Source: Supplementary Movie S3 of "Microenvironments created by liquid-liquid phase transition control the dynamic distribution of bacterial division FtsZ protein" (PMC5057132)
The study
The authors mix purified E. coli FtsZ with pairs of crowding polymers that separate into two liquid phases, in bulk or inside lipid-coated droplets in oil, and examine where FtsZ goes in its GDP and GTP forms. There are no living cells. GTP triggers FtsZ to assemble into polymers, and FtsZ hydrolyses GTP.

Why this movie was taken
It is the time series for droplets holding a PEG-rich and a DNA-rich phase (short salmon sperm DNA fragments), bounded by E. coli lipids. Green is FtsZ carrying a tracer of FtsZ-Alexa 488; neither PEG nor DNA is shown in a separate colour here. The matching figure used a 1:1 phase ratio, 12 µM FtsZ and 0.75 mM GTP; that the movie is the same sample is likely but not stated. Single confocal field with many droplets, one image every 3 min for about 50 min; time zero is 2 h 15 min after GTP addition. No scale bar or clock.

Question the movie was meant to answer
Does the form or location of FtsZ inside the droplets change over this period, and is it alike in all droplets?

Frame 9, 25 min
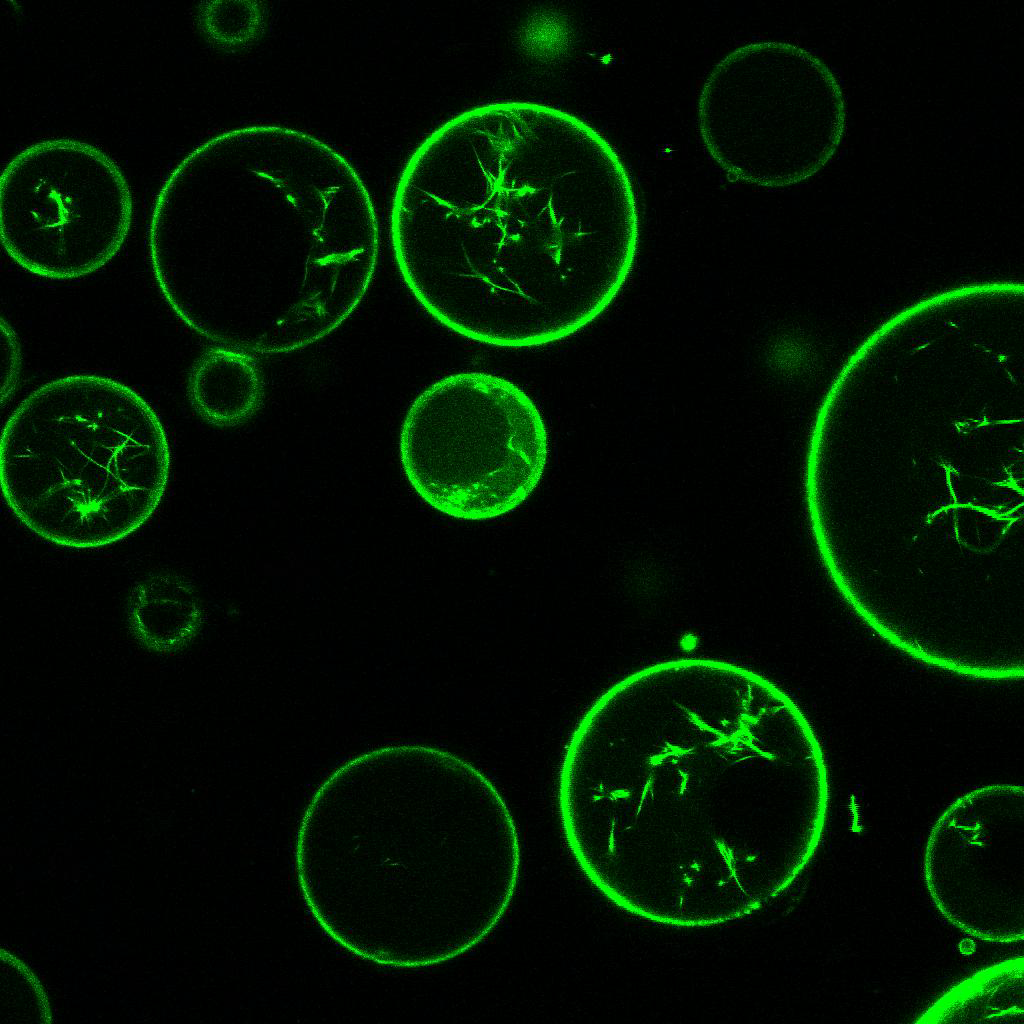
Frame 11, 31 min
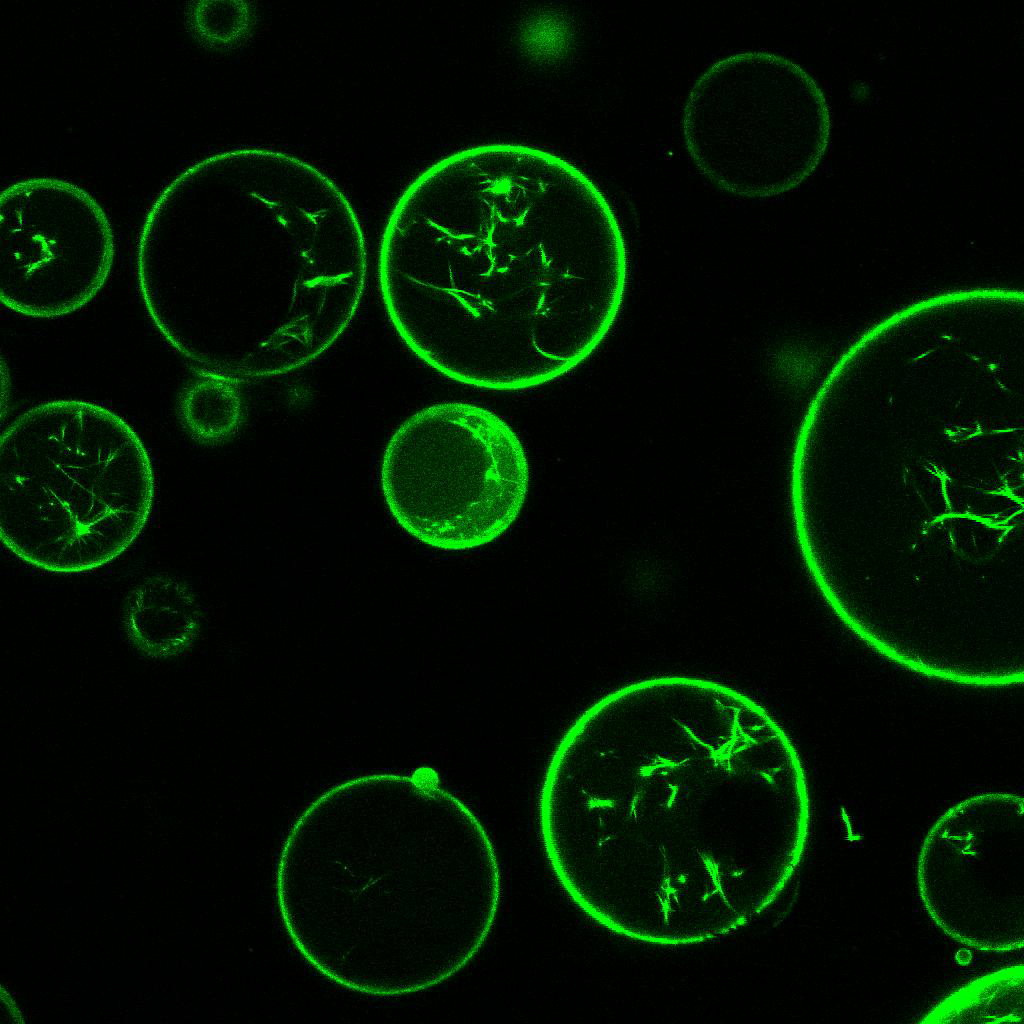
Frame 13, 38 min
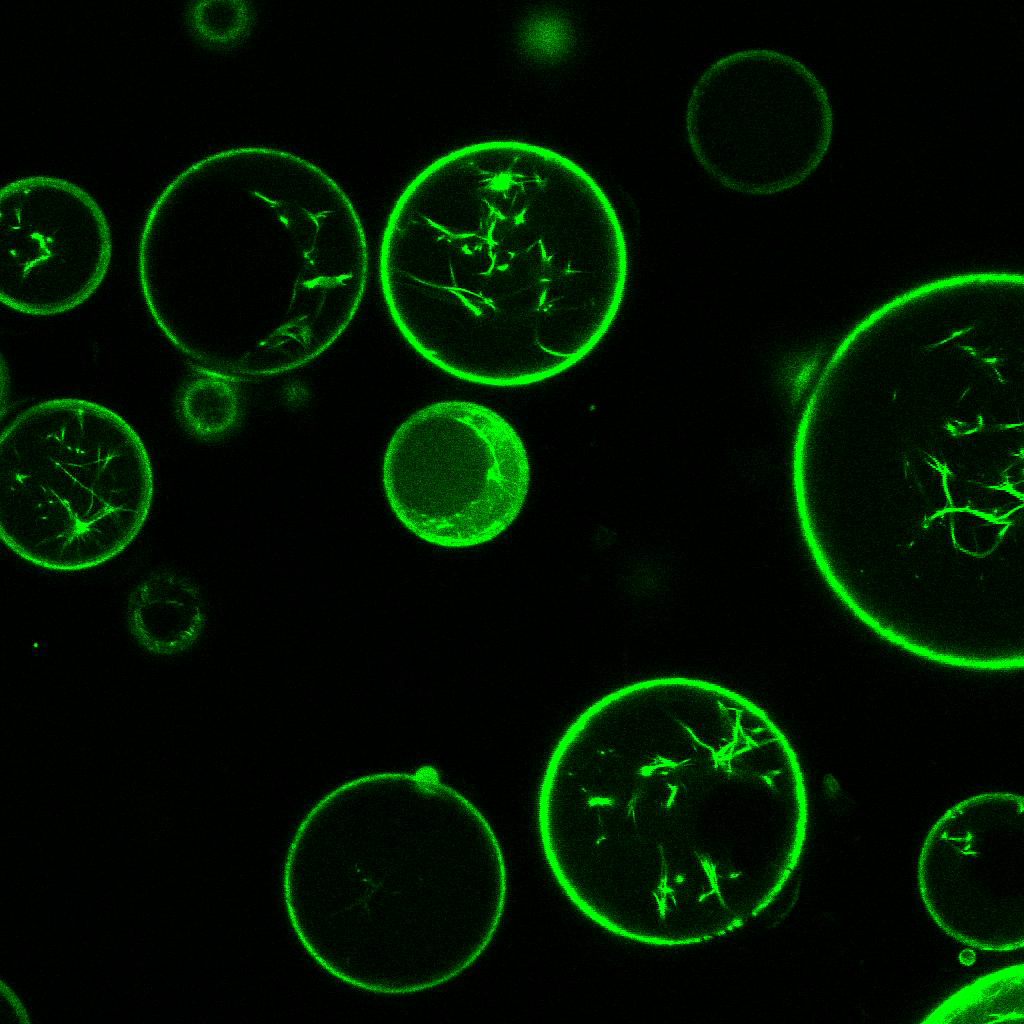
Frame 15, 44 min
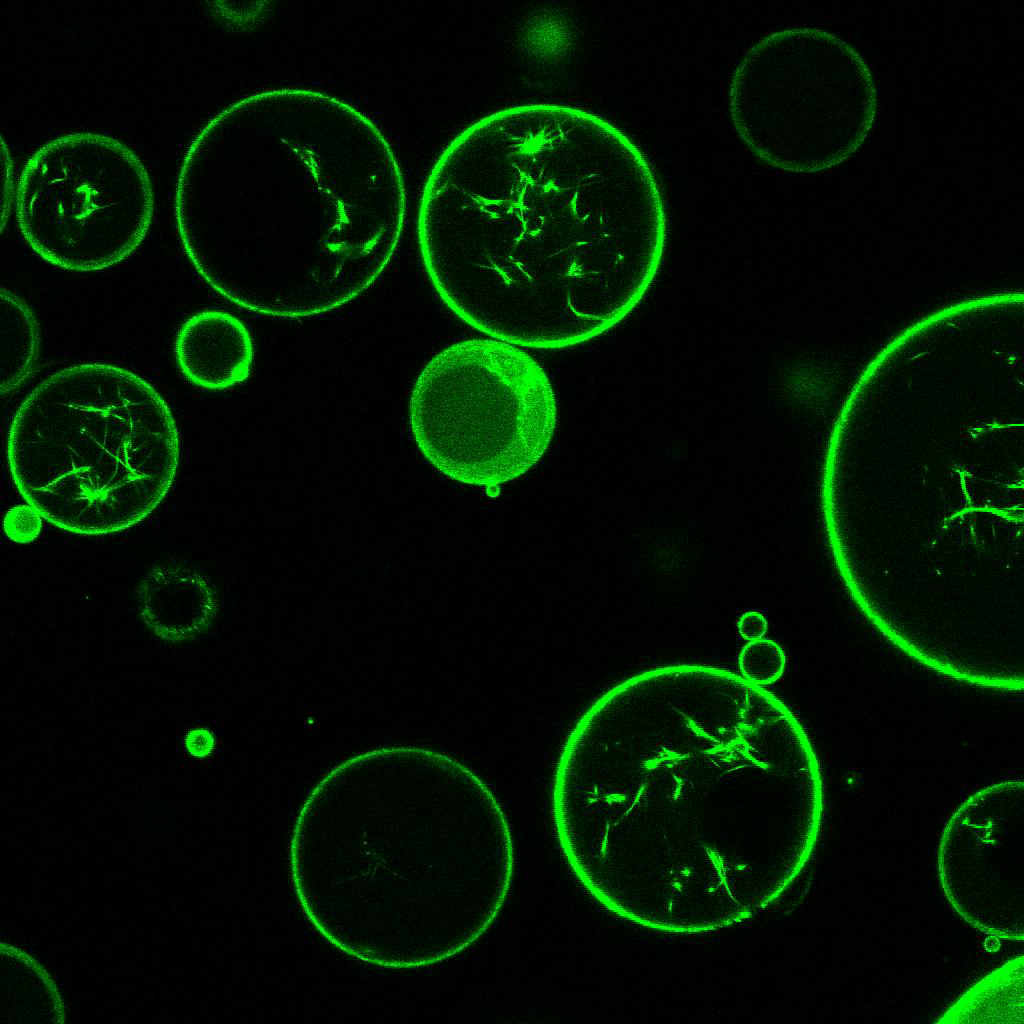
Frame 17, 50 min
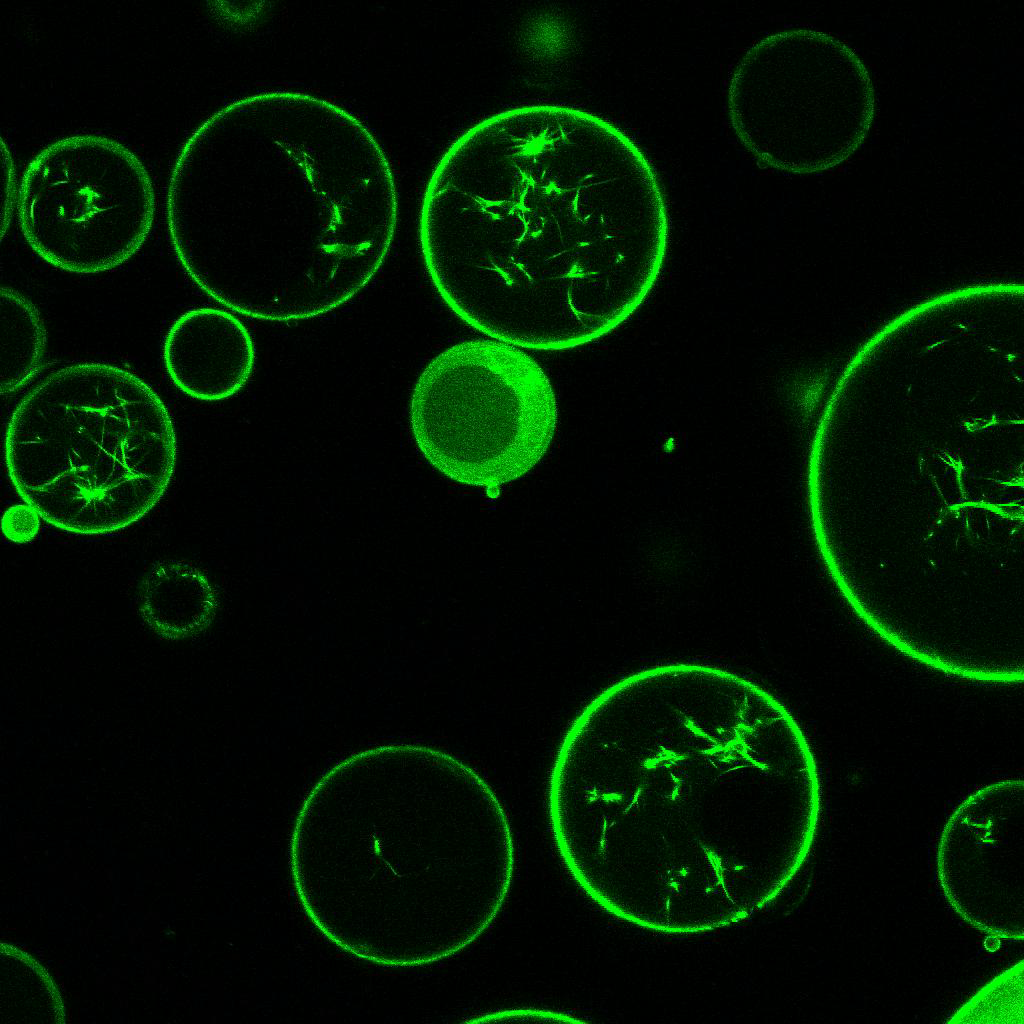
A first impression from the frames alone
The FtsZ-preferring phase may wrap the other phase completely, so part of the rim could be a wetting layer. From about 44 min the dim phase looks like an off-centre core with FtsZ signal on all sides, thick on one side and thin on the other, and the thin side resembles the crescent more than a separate sharp rim. In two-phase droplets, one phase can completely wet the wall. Inference: some of the bright rim in phase-separated droplets could be a thin film of the FtsZ-rich phase rather than FtsZ bound to lipid. The notes treat the rim as boundary accumulation and do not consider this.

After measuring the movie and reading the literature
Shell around a core does not explain rim
In one small droplet the PEG liquid is a ball sitting off-centre inside the FtsZ-rich DNA liquid, as the paper's own figures already show, but at the start of the movie the bright FtsZ line at its edge is too bright to be just a thin film of that liquid.

When two polymer liquids share a lipid-coated droplet, one may coat the wall and shut the other away from it. The first reader saw this in one small droplet and asked whether the bright FtsZ rim could be such a coat. All statements below concern that one droplet (1 of 6 measured) unless noted.

What could not be tested comes first. No image labels DNA or lipid in PEG/DNA droplets, there is no verified single-phase control, and the rims are 1.3-2.3 um wide, so they are not at the optical limit.

The shape is real. The dim region is a round core of radius about 49 px in a droplet of 73 px. By frame 17 the thin side is a shell about 12 px, or 2.8 um, thick; a line-like rim alone fits badly (rms 23.0, against 3.9 for shell plus surface layer). Movie S4 is a z-scan of the same field (slice 9 correlates at 0.985 with the last frame). There the core is a disc inside the wall in 10 of 10 slices fitted, with weak fits near the top. In three dimensions it reaches the wall within error (-5.8 to +0.9 px), so complete wetting is not decided. The shell is visible in Fig. 7b before 44 min; core movement and the brighter lumen then made it obvious.

The early rim is a different matter. At time zero it measures 235 beside the core and 240 beside the crescent, with crescent lumen about 80. A film of that liquid cannot be brighter than the liquid, so extra FtsZ sits at the wall, whether bound to lipid or condensed in a film. In two PEG/dextran images the rim is about equally bright beside either phase (near saturation).

Some measurements point the other way. By frame 17 the thin-side peak is 0.81 of the crescent, and on part of the crescent side no wall excess remains. In S4 the rim is weakest on the core side, though shading affects that side. Rims in S4 slices 6-7 remain bright elsewhere, and the outer radius falls by 1.4 px during the movie, so the cause of the fading, disassembly or plane, is untested. The shell is dimmer (149) than the crescent (196).

The source paper shows this droplet with PEG in red (Fig. 7b), draws PEG as an enclosed disc (Fig. 6c), and shows more round cores and one lobed PEG region (S7, S8). It attributes wall signal to unspecific lipid binding; later bead work measures such adsorption. Wetting by one of two polymer phases is established in vesicles.

Verdict: geometry confirmed and already pictured; film as the main cause of the early rim not supported; a late, local film contribution is likely. The residue is a caution about reading rim intensity beside the core.

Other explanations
1. Rim is only a film with the crescent's diffuse composition, early: about 7%. Against: 2.9-fold brightness at frame 1. For: at frames 6 and 14 shell-only and rim+shell fits are close (rms 7.7/7.0 and 6.0/4.8), and rim-only at frame 6 is also close (8.1), so profiles alone do not decide.
2. Film loaded with condensed FtsZ rather than lipid-bound FtsZ: about 20%. For: rim 1.3-2.3 um wide, while narrower features are resolved. Against: smooth continuous rim; cited lipid-bead binding. Not separable without DNA and lipid labels.
3. Partial wetting with a small PEG-lipid contact patch: about 50%. For: closest gap zero or negative. Against: core outline stays round in S4 slices, with weak fits at the top where contact is expected.
4. Tilted lens that only looks like a core in section: about 3%; rejected by S4.
5. Focus or stage jump creates the 44 min change: partly. The field shifts between frames 14 and 15 but outer and core radii barely change (72.7/72.6 and 49.1/48.8). Core movement plus brighter lumen fits better; slow drift from frame 1 to 17 is not excluded.

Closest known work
PMC5057132 (source, opened): same droplet and geometry; rim assigned to lipid binding. New here: the z-series sphere fit, shell thickness, and the brightness test of the film idea.
PMC6465328 (opened at passages), nearest for the mechanism: complete and partial wetting of lipid vesicles enclosing two aqueous phases. Same principle; there PEG/dextran in bilayer vesicles, PEG wets near the critical point, no FtsZ.
PMC5651908 (opened at passages): nonspecific adsorption of FtsZ-GDP and FtsZ-GTP on lipid-coated beads without ZipA. Supports a wall layer; no phase separation.
PMC9670838 (opened at passages): FtsZ/SlmA condensates at lipid surfaces; also states that FtsZ does not bind the cytoplasmic membrane on its own, which cuts against simple lipid binding.
PMC8694483 (opened at passages): DNA positioning in PEG/dextran droplets; no wall film.
PMC9354246 and PMC9965763: search listing only.

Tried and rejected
First circle fit failed on frames 15-17 because the droplet moved; redone in a check. Core fits at frames 1 and 4 discarded (filaments fitted). Rim-only fit at frame 1 (rms 37) stuck in a poor minimum and is not used; the frame-1 rim+shell fit returned a zero shell level and is not used for thickness. Diffraction-limit test not decisive. Single-phase PEG/DNA control not available. Film as the whole early rim rejected on brightness. The GDP droplet in S7c is only weak support that a shell alone makes no rim: it is one droplet, its neighbour shows more edge signal, and the Ficoll GDP droplet in S7b does have a rim.

